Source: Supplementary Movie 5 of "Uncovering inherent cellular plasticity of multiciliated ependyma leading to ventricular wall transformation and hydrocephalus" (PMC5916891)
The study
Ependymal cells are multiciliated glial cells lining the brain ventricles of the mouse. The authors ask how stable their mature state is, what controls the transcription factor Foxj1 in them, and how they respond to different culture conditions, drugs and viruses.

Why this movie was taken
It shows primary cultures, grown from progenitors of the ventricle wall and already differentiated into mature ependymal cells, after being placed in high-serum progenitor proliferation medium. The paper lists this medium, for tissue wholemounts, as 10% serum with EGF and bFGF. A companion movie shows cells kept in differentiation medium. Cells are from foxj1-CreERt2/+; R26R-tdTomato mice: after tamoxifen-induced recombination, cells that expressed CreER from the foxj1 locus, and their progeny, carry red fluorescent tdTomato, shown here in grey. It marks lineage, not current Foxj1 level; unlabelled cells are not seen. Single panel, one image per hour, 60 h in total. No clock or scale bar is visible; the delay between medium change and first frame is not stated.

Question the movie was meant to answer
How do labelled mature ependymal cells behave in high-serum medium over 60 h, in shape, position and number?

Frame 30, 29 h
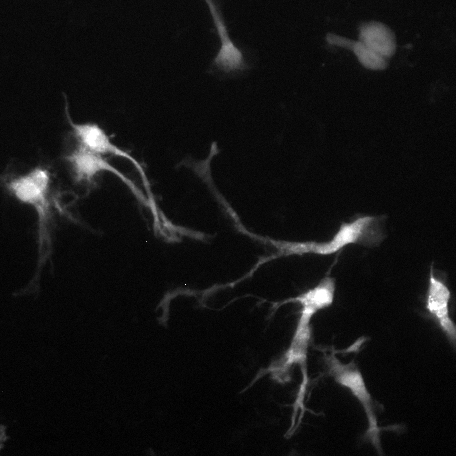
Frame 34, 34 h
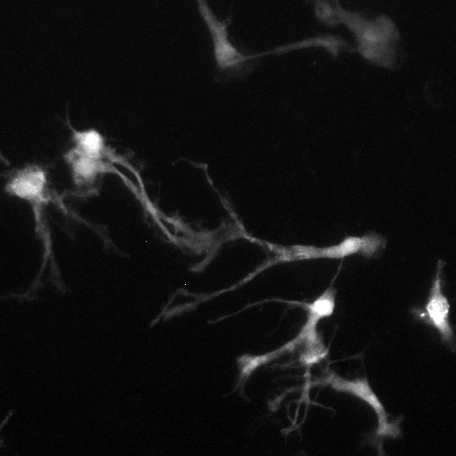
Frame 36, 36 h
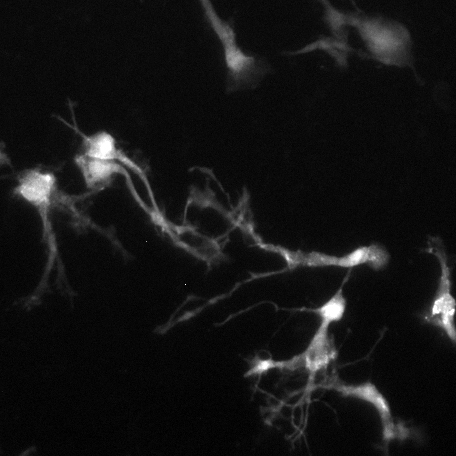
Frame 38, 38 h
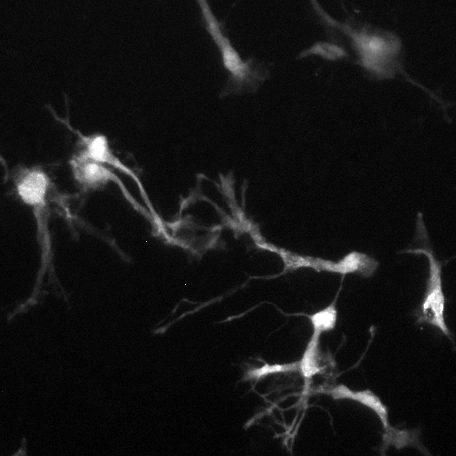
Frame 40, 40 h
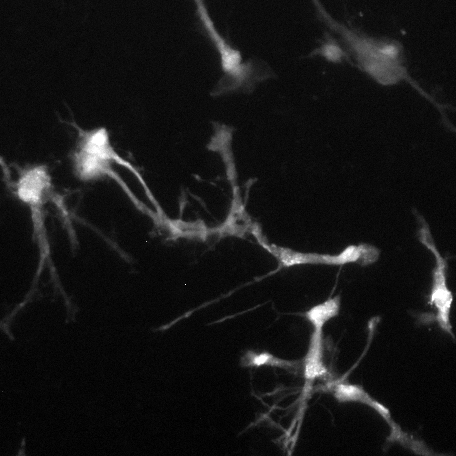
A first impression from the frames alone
Two post-cleavage bodies come back together and a single large body is all that is clear afterwards, suggesting failed or reversed cytokinesis. Frames: a sharp cleft at 29 h, two bodies with a dark gap at 31 h, overlap by 33 to 34 h, then one broad body from about 36 h, with only a brief hint of a second body near 51 h. The daughters do not disperse, although other cells remodel vigorously. Established: glial and other cells that re-enter the cycle can fail late cytokinesis and become binucleate. Inference: a mature-lineage cell may start division but not finish it, which would make cell number a poor readout of cycle entry. Two tightly overlapping daughters remain possible.

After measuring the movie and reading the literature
Two daughter cells rejoin; fusion is not shown
In one labelled brain-lining cell that appears to divide in high-serum medium, the two daughters come back together within four hours and look mostly like one body for a day, and this movie cannot show whether they merely overlap, the likelier case, or failed to finish dividing.

The test that would decide this, nuclei and membranes in the same cell, cannot be run: the movie has one cytoplasmic colour and one frame per hour. The substitute I could run, asking whether the late shape is peculiar to two cells, came out non-specific.

What is seen, in one cell: a faint labelled cell brightens over a day, and at 29 h it condenses, pulls in most processes and shows a notch. An hour later there are two bodies with a dark gap. This matches the division the authors mark in Movie 6, so I take it as a division, without a chromatin label. The bodies then come back together. The dip between them falls from 0.77 to 0.31 of the dimmer body over frames 31-33, and 9 of 9 frames from 34 to 42 show one peak. In the two divisions the authors mark, the sisters stay resolved in 33 of 33 frames.

Does one peak mean one cell? Not here. Two bodies with separate trunks at upper left also give one peak in 14 of 14 frames 40-53, then two in 6 of 7, though saturation helps them merge. Equally, I cannot show that our cell is two. A bright spindle lies over a dim fan at frames 51-60, with a shallow seam in a few rows at frame 60, but an apparently single cell at the top of the field also has a bright body over a dim fan. The counter splits apparently single cells as well, in 5 and 7 of 16 frames. The outline shrinks after contact but expands again by frame 43, and brightness is confounded by steady brightening. The ridge on the lower border at frames 35-38, in line with the lower daughter's old process, is the best hint of a separate cell, and in profile it is within noise.

I therefore put completed division with overlapping sisters at about 68%, mostly because that is the usual outcome of mitosis, and furrow regression at about 25%. The first reader's event is real up to the rejoining; failed cytokinesis is neither shown nor excluded.

The source reports division in this medium (Fig. 7a) and I found no mention of failure. The nearest glial study found most labelled reactive astrocytes as close doublets, about 15% of doublets being binucleate (PMC7158149), so both outcomes are already known in glia. Late furrow regression is filmed in hepatocytes (PMC11090133).

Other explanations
1. Furrow regression or failed abscission, one binucleate cell (about 25%). For: rejoining within 3-4 h; no dispersal for 26 h, unlike the two marked divisions (0 of 33 frames merged); later two-level shape is compatible with one cell. Against: nothing specific; only that completed division is commoner and that projection also merges other bodies. Not excluded.
2. Not a division of one cell: two overlapping cells or a shape change (about 5%). For: no chromatin label; the object is two-lobed before frame 26. Against: compaction, process withdrawal and two bodies an hour later, as in Movie 6 frames 5-7.
3. Loss of one daughter, lower-left object being debris (about 2%). Against: flux does not fall; faint tether from it to the soma at frames 36-37, 42, 50, 57-58.
4. Drift, focus or display artefact: unlikely for the separation, since the bodies move relative to each other; frame-to-frame jumps at 35-36 do add uncertainty as they merge.

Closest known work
Nearest: PMC7158149 (opened, passages). Reactive rat astrocytes: most BrdU-positive cells were close doublets; 45 of 279 doublets (about 15%) had two nuclei with no membrane between. Same: undispersed glial daughters, some truly binucleate. Differs: fixed tissue, other cell type, membrane and nuclear labels.
PMC5916891 (opened, source): same cells and medium, division shown, failure not mentioned.
PMC11090133 (opened, passages): human hepatocyte organoids, 5-8% of M phases regress the furrow late. Same mechanism as the proposed one, seen live with labels.
PMC5125678 (abstract only): TGFbeta-induced cytokinesis failure in hepatocytes.
What is left as new: only that the same could happen in ependymal-lineage cells, which this movie does not show. No ependymal case appeared in checks (titles and abstracts only).

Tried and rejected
Two-level (spindle over fan) shape as proof of two cells: a cell taken as single shows it too. Peak counting as proof either way: it merges the upper-left pair and splits apparently single cells. Area shrinkage: reverses by frames 43-44. Integrated brightness: confounded by steady brightening and the jump at 35-36. First control-pair crop cut the upper cell; repeated wider. Movies 1, 2 and 7 not opened: two wholemounts and a 1.5 h recording.

